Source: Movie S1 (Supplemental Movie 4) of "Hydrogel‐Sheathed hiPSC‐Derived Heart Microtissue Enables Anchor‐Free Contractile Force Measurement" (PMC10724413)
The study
The authors use a microfluidic device to make long fibres with a core of human cells in collagen inside a calcium alginate hydrogel sheath, and develop a way to measure contractile force without anchoring the tissue.

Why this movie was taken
It is part of the search for stable culture conditions. Human iPSC-derived cardiomyocytes (line 253G4) were mixed 75:25 with normal human ventricular cardiac fibroblasts and cultured in different media. This is a transmitted-light view, probably phase contrast, of many overlapping fibres in one field, some out of focus. There is no fluorescent marker and no drug is mentioned. The paper gives a core of about 100 µm and a sheath of about 200 µm across. One panel, 90 frames; no clock or scale bar, and the frame interval is not stated.

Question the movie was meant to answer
Under this culture condition, do the fibres move, and if so, where and with what timing across the field?

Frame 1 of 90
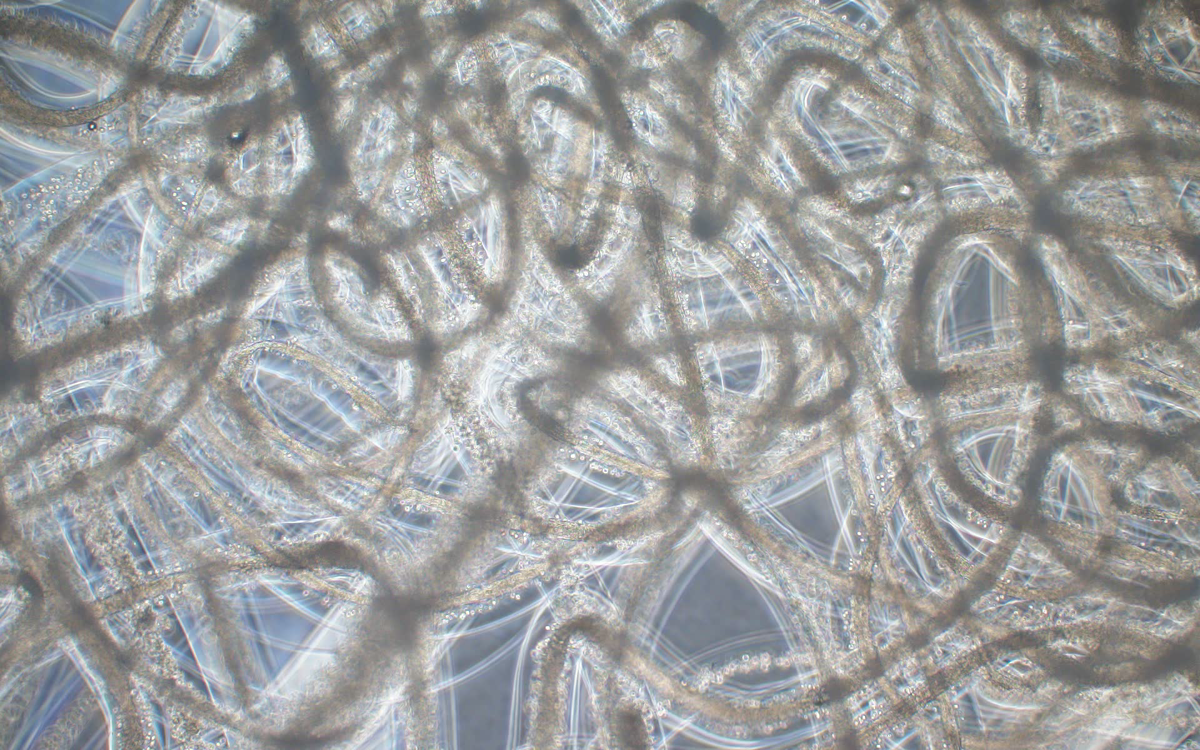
Human iPSC-derived cardiomyocytes and ventricular cardiac fibroblasts, seeded 75:25 in collagen, form the core of each of these long fibres, and a calcium alginate sheath confines them. Cardiomyocytes of this kind usually beat spontaneously: an action potential admits calcium, the sarcoplasmic reticulum releases more, and the sarcomeres shorten. Gap junctions can pass the action potential from cell to cell, so a well-coupled core should twitch along its length, while poorly joined stretches would beat separately or stay still. Fibroblasts pull on and remodel the collagen, which helps compact the cells into a tissue. Because the fibres are unanchored, shortening could bend or shift a whole loop, and the movie asks whether, where and in what rhythm this happens.

At this moment the cells have largely gathered into continuous, dense cords that curve through the culture, with pale sheath edges running beside them. Compaction looks uneven: some stretches are smooth and compact, whereas others are granular, with separate round cells along their margins. Those round cells are probably unincorporated or dying, though this view cannot test viability. One frame cannot show beating or its phase, and since the fibres overlap, a moving fibre could also drag passive neighbours.

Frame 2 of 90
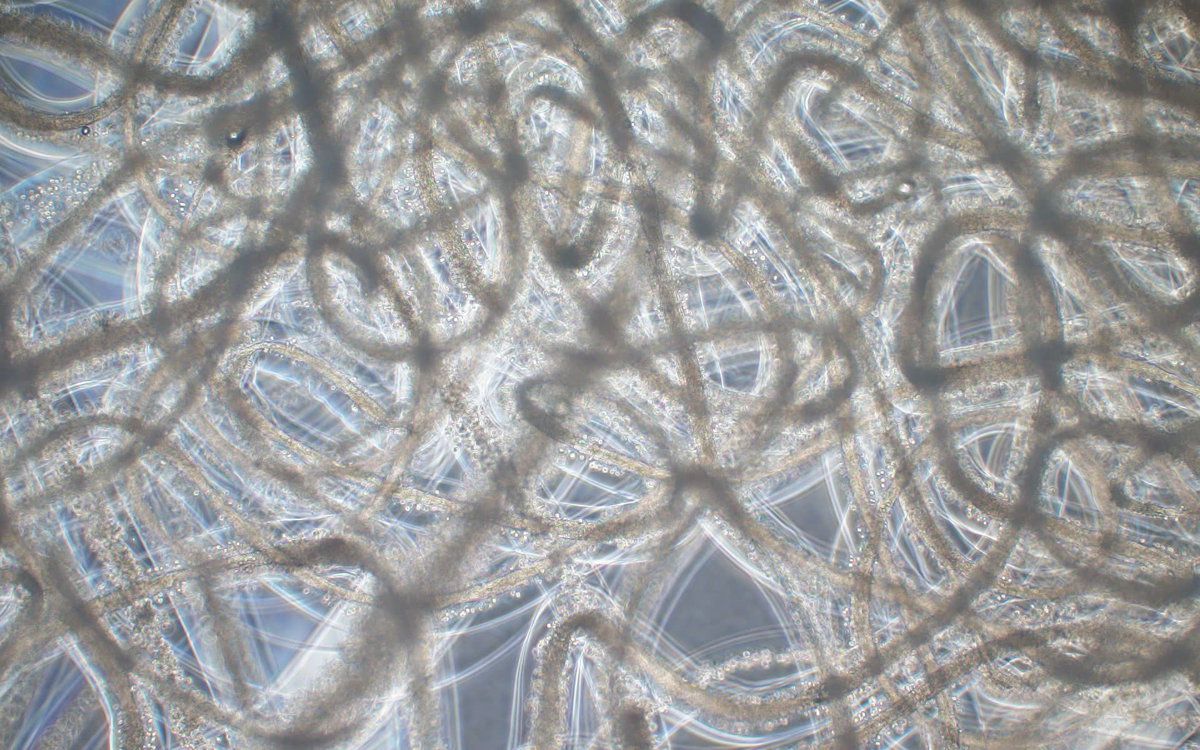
At least some fibres are moving, most likely because cardiomyocytes are twitching or relaxing within their cores. Around the large loop, the core crossing its lower part shifts toward the arch by about a fifth of a core's width, and its continuation beyond the loop shifts still more. The top of the arch stays nearly in place, while the bent core below the central junction and the bodies on the opposite side of the culture move in other directions. Such unequal displacement argues against drift of the whole dish and suggests that force acts locally on the unanchored tissue.

Sarcomere shortening along a curved core would probably change its bend or pull on its sheath, carrying adjoining stretches with it. The shifting core may itself be passive, dragged by a contracting fibre it touches. Slower fibroblast compaction of the collagen would be expected to build up steadily rather than reverse. Two frames cannot separate shortening from recoil or show a rhythm. The step is also far larger everywhere than those just after it, so some time may be missing here and the speed cannot be judged.

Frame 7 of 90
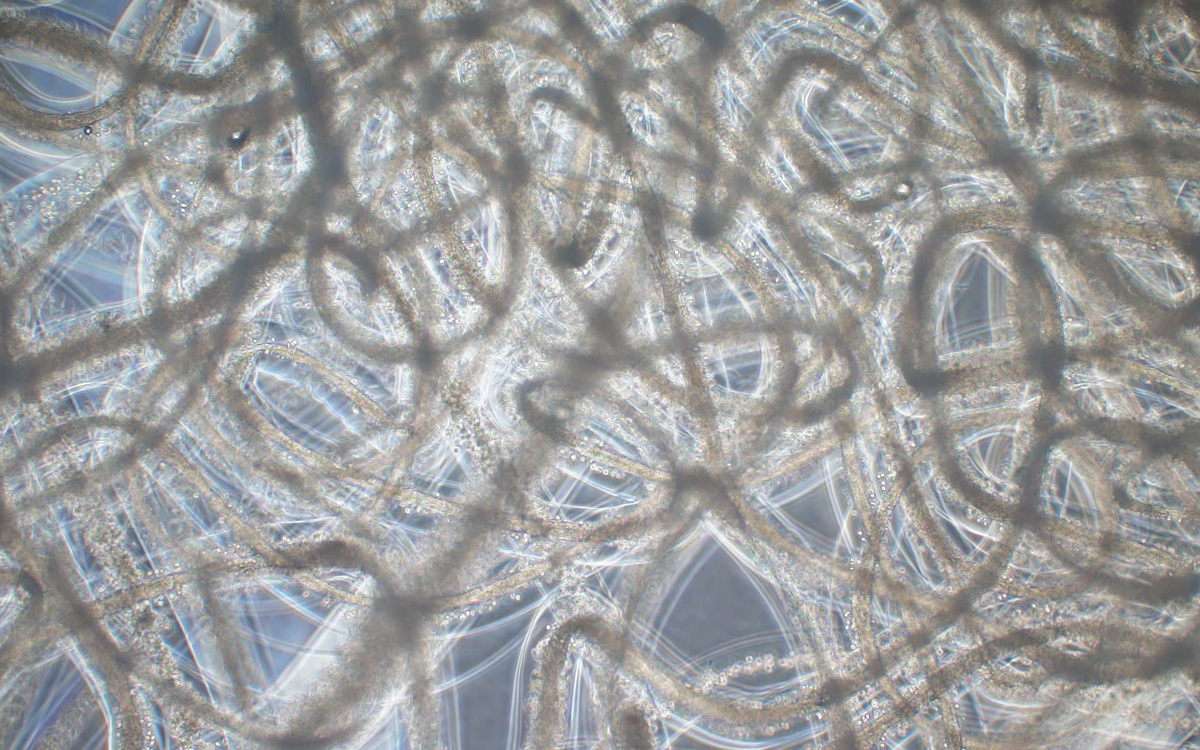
The unanchored fibres are still shifting slightly, and at the large loop the motion has reversed, which fits cardiomyocyte twitching better than steady collagen compaction by fibroblasts. The core crossing the loop's lower part, which had moved toward the arch, now lies a little farther from it. That is probably elastic recoil as sarcomeres relax, although a neighbouring fibre pulling the other way would look the same.

Movement is also unequal elsewhere. The core descending from the central fibre junction changes its position slightly relative to the open space beside it, while the junction barely moves. Small bodies lying among fibres on opposite sides of the culture shift slightly toward one another, again arguing against drift of the whole dish. Tension is therefore probably passing through touching sheaths, so the motion cannot show which cores contract. All shifts are much smaller than a core's width, and a single reversal does not establish a rhythm or synchrony.

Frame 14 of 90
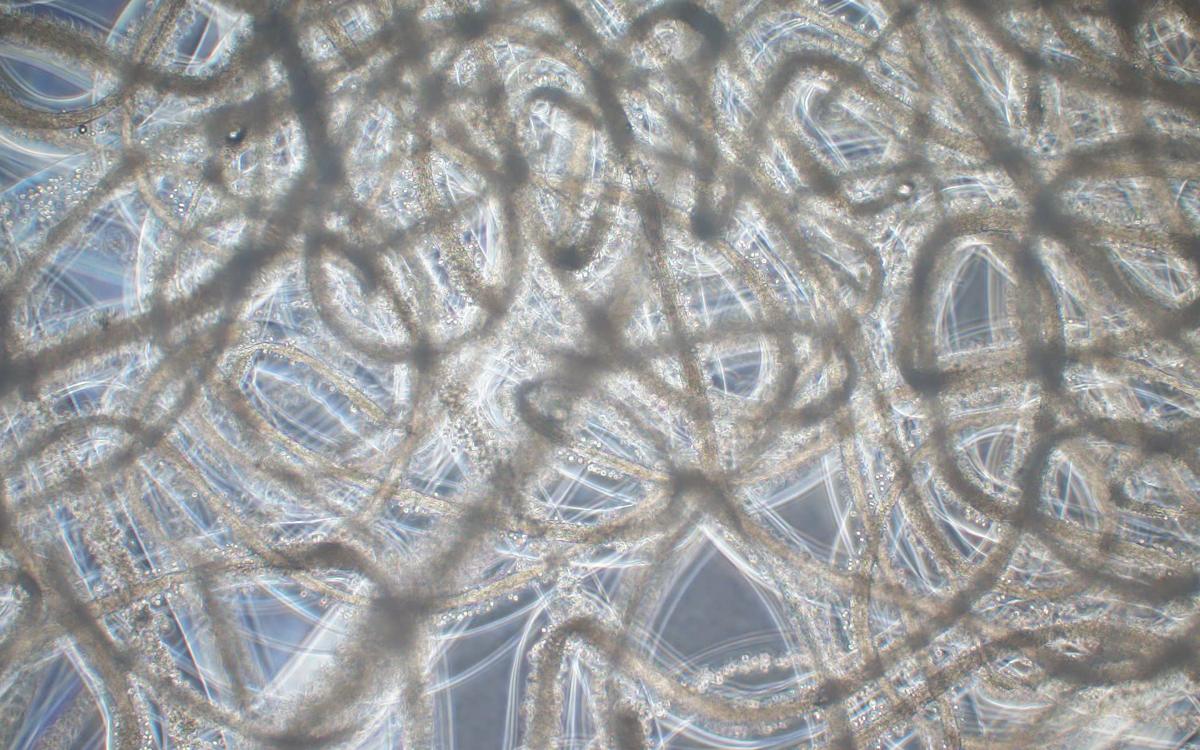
The core descending from the central junction completes a twitch: it keeps moving toward the inside of its own curve until about frame 9, then returns by about a fifth of a core's width by frame 12. Cores toward its far end move and return with it, so they probably share one contraction. Shortening of a curved core held at its ends should draw it inward along its curve in just this way, and a complete out-and-back movement fits cardiomyocyte contraction and relaxation better than steady fibroblast compaction.

On the side away from the large loop, the two small bodies barely move at first, or edge slightly inward, then travel toward the near edge of the culture. Part of this may be recoil. In the last step, however, the long thick core below them starts to shift the same way, so a pull from that core, contracting, is as likely. The bright body nearer the large loop moves back the other way. The shifts stay well below a core's width, and the unknown frame interval gives neither a speed nor a beating rate.

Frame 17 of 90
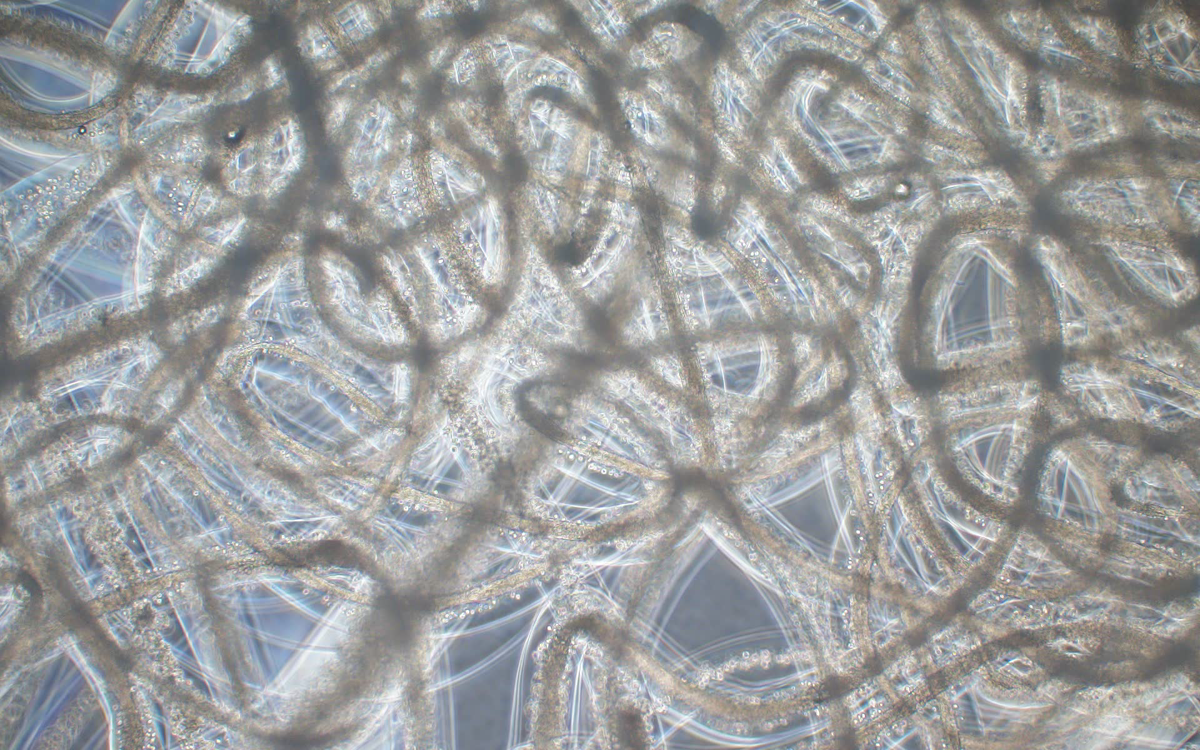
Several cores contract at nearly the same time. On the side away from the large loop, the long thick core moves away from the oval loop by more than a seventh of its width in this interval, and over a quarter since the stroke began at frame 13. Its whole visible length, including the arc beside the inner body, shifts toward the inside of its curve, as a core would if its cardiomyocytes shortened while its ends were held. The small bodies reach their outermost position with it, so their earlier outward movement was probably a pull from this contraction rather than recoil.

Below the central junction, the compact core that bends back on itself jerks toward the large loop by about a fifth of a core's width. The crossing core in that loop and its continuation start to move a frame or two later, and the bright body near the loop is drawn about a tenth of a core's width toward the middle of the culture. The central junction shifts much less. One shared moment does not show that these cores are coupled; separately paced fibres can coincide by chance.

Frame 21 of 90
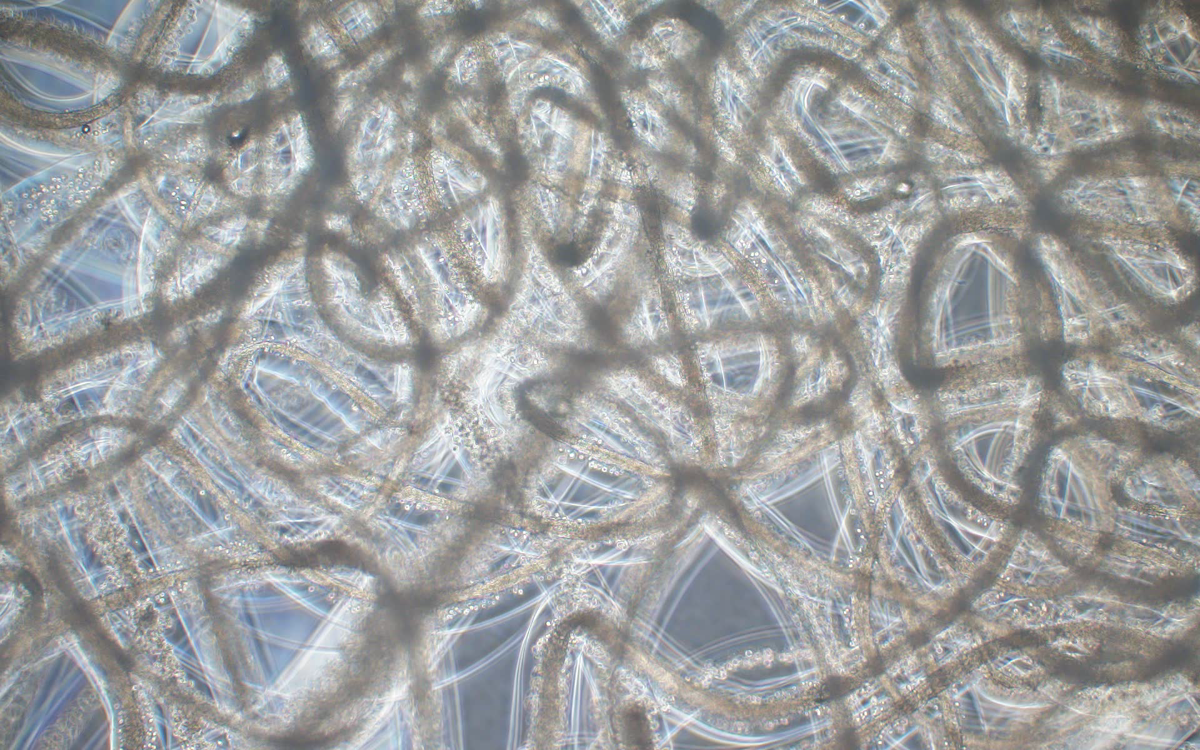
The long thick core relaxes and swings back toward the oval loop by about a sixth of its width, most strongly between frames 18 and 21. The arc beside the inner body returns by about a fifth, and both small bodies are carried inward with it. The inward movement is therefore probably recoil of the core and its sheath as the cardiomyocytes relax, and the faster outward stroke before it was the contraction. The oval loop beyond barely shifts, so this core moves on its own rather than with a drifting culture.

In the large loop the crossing core completes its stroke toward the arch and holds there near frame 21, with its continuation beyond the loop moving further. It moved toward the arch and returned once before, at frames 2 and 7, so this stretch has probably contracted twice. The bright body near the loop has begun to settle back. These cores are in different phases: one is recoiling while another is still shortened. Each out-and-back movement looks like a heartbeat-like twitch, although one full cycle of the thick core does not yet give a period.

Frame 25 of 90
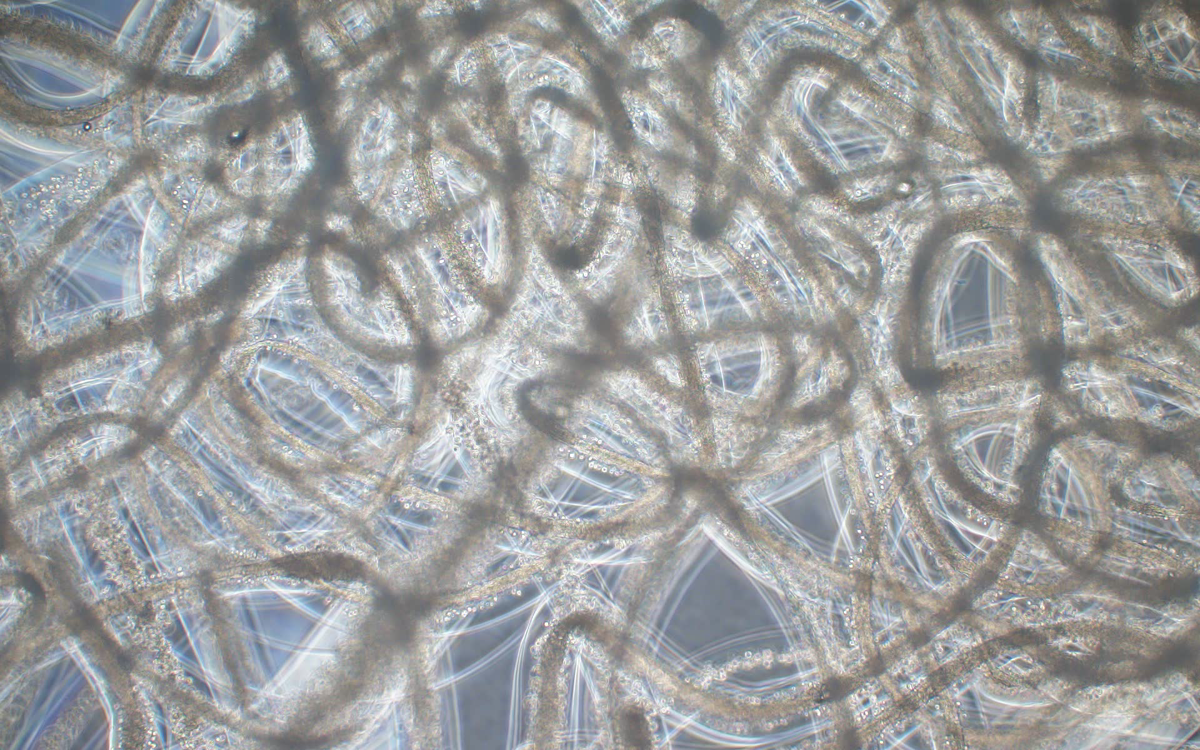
A single core on the side away from the large loop contracts hard. Its thick stretch, which had arched over an open gap before meeting a dark fibre junction, drops into the gap by nearly half its width within about three or four frames, starting after frame 21. Its sheath edge moves with it and the arch flattens. The core moves toward the inside of its own curve, as expected if its cardiomyocytes shorten while its contacts hold the ends, and the sudden onset fits a twitch far better than slow compaction. The dark junction is tugged too, but by much less, and the oval loop moves little. A pull from an unseen neighbour remains possible.

The outermost small body also shifts, by about a tenth of a core's width, as the fibre beside it is drawn inward; the inner body holds nearly still. The long thick core stays close to its relaxed position, and the crossing core in the large loop recoils away from the arch. One fibre contracts while others relax, so the tangle is not beating as a single unit.

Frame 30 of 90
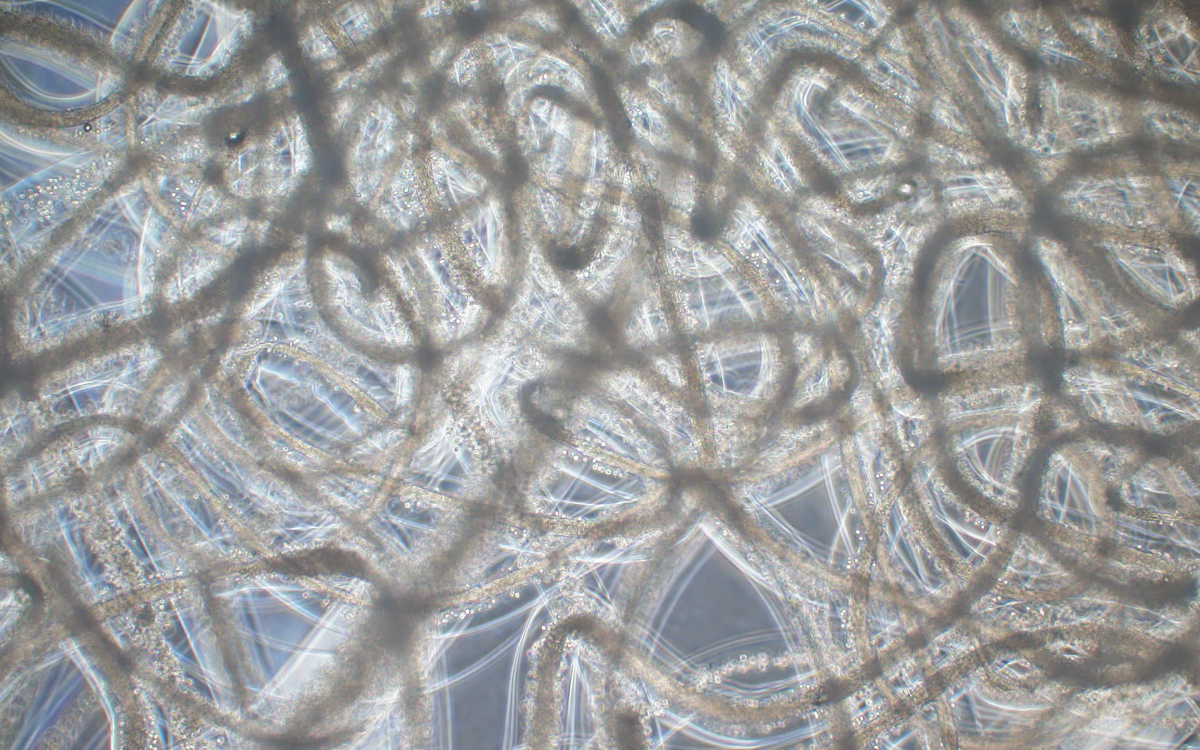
The arched core is relaxing. After its deepest point near frames 26 to 27 it springs back over the open gap, recovering almost half of its bend by frame 30. Its fall took only a few frames and its recovery is slower, a fast-in, slow-out shape that fits a cardiomyocyte twitch followed by elastic recoil of collagen and alginate. Its earlier flattening was therefore reversible.

Nearer the edge, the fibre beside the small bodies also recoils, after its own inward pull at about frame 22. The innermost body moves back toward the near edge, while the outermost peaks inward and returns with little net change.

At the large loop, the crossing core settles away from the arch by about a tenth of a core's width. The top of the arch dips toward it by slightly more, mostly around frame 29, in what may be a small twitch of its own. Separate cores are thus relaxing and contracting at once. Some of the shared shift is common to much of the tangle and may be passive.

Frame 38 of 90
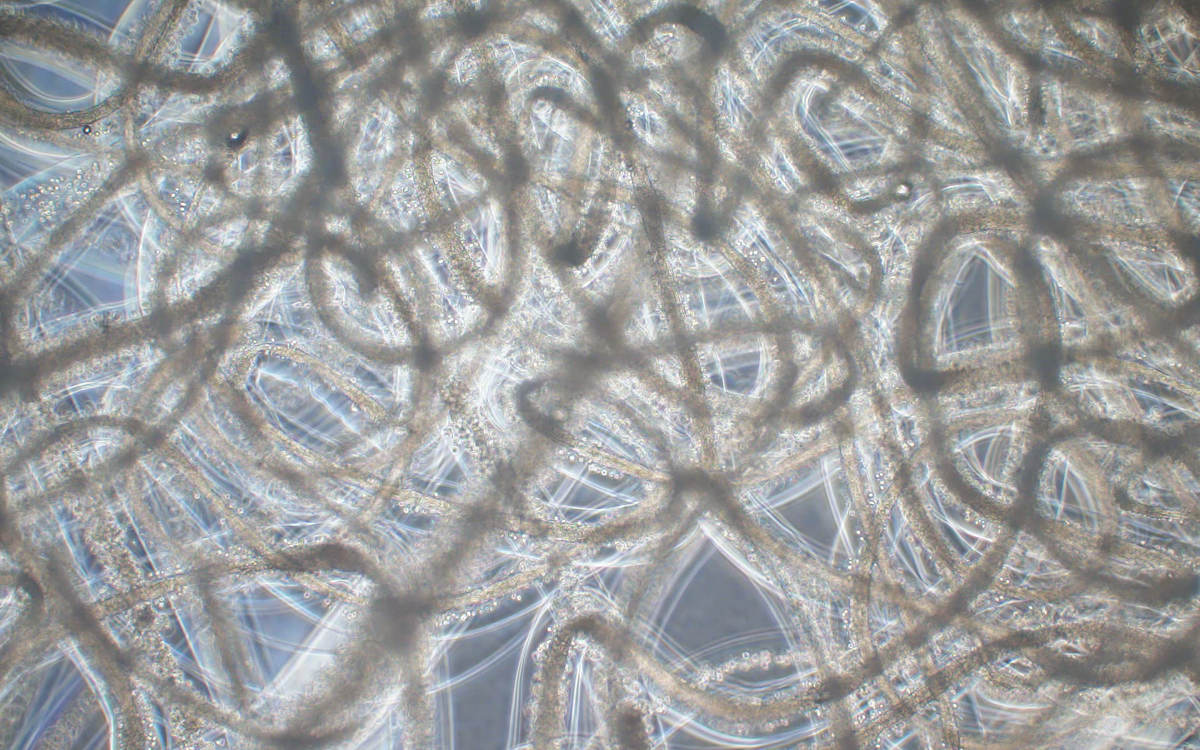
The bent core below the central junction contracts again, jerking toward the large loop by about a fifth of a core's width at frames 35 to 37. The crossing core in the large loop and its continuation beyond it follow about two frames later. The same two stretches moved in the same order at frames 14 to 17, about 21 frames earlier, so they have a repeated beat and share it. They probably belong to one long fibre, or are tied mechanically, since separate fibres would not be expected to keep the same delay.

The bright body near the large loop is pulled toward the middle of the culture from frame 33 to 37, by about an eighth of a core's width, in a second twitch of its region. On the opposite side, the long thick core stays in its relaxed position, and the arched core continues to settle back slowly over the gap. The small bodies move little overall. These cores are quiet while the others contract, so the fibres do not all follow one pacemaker.

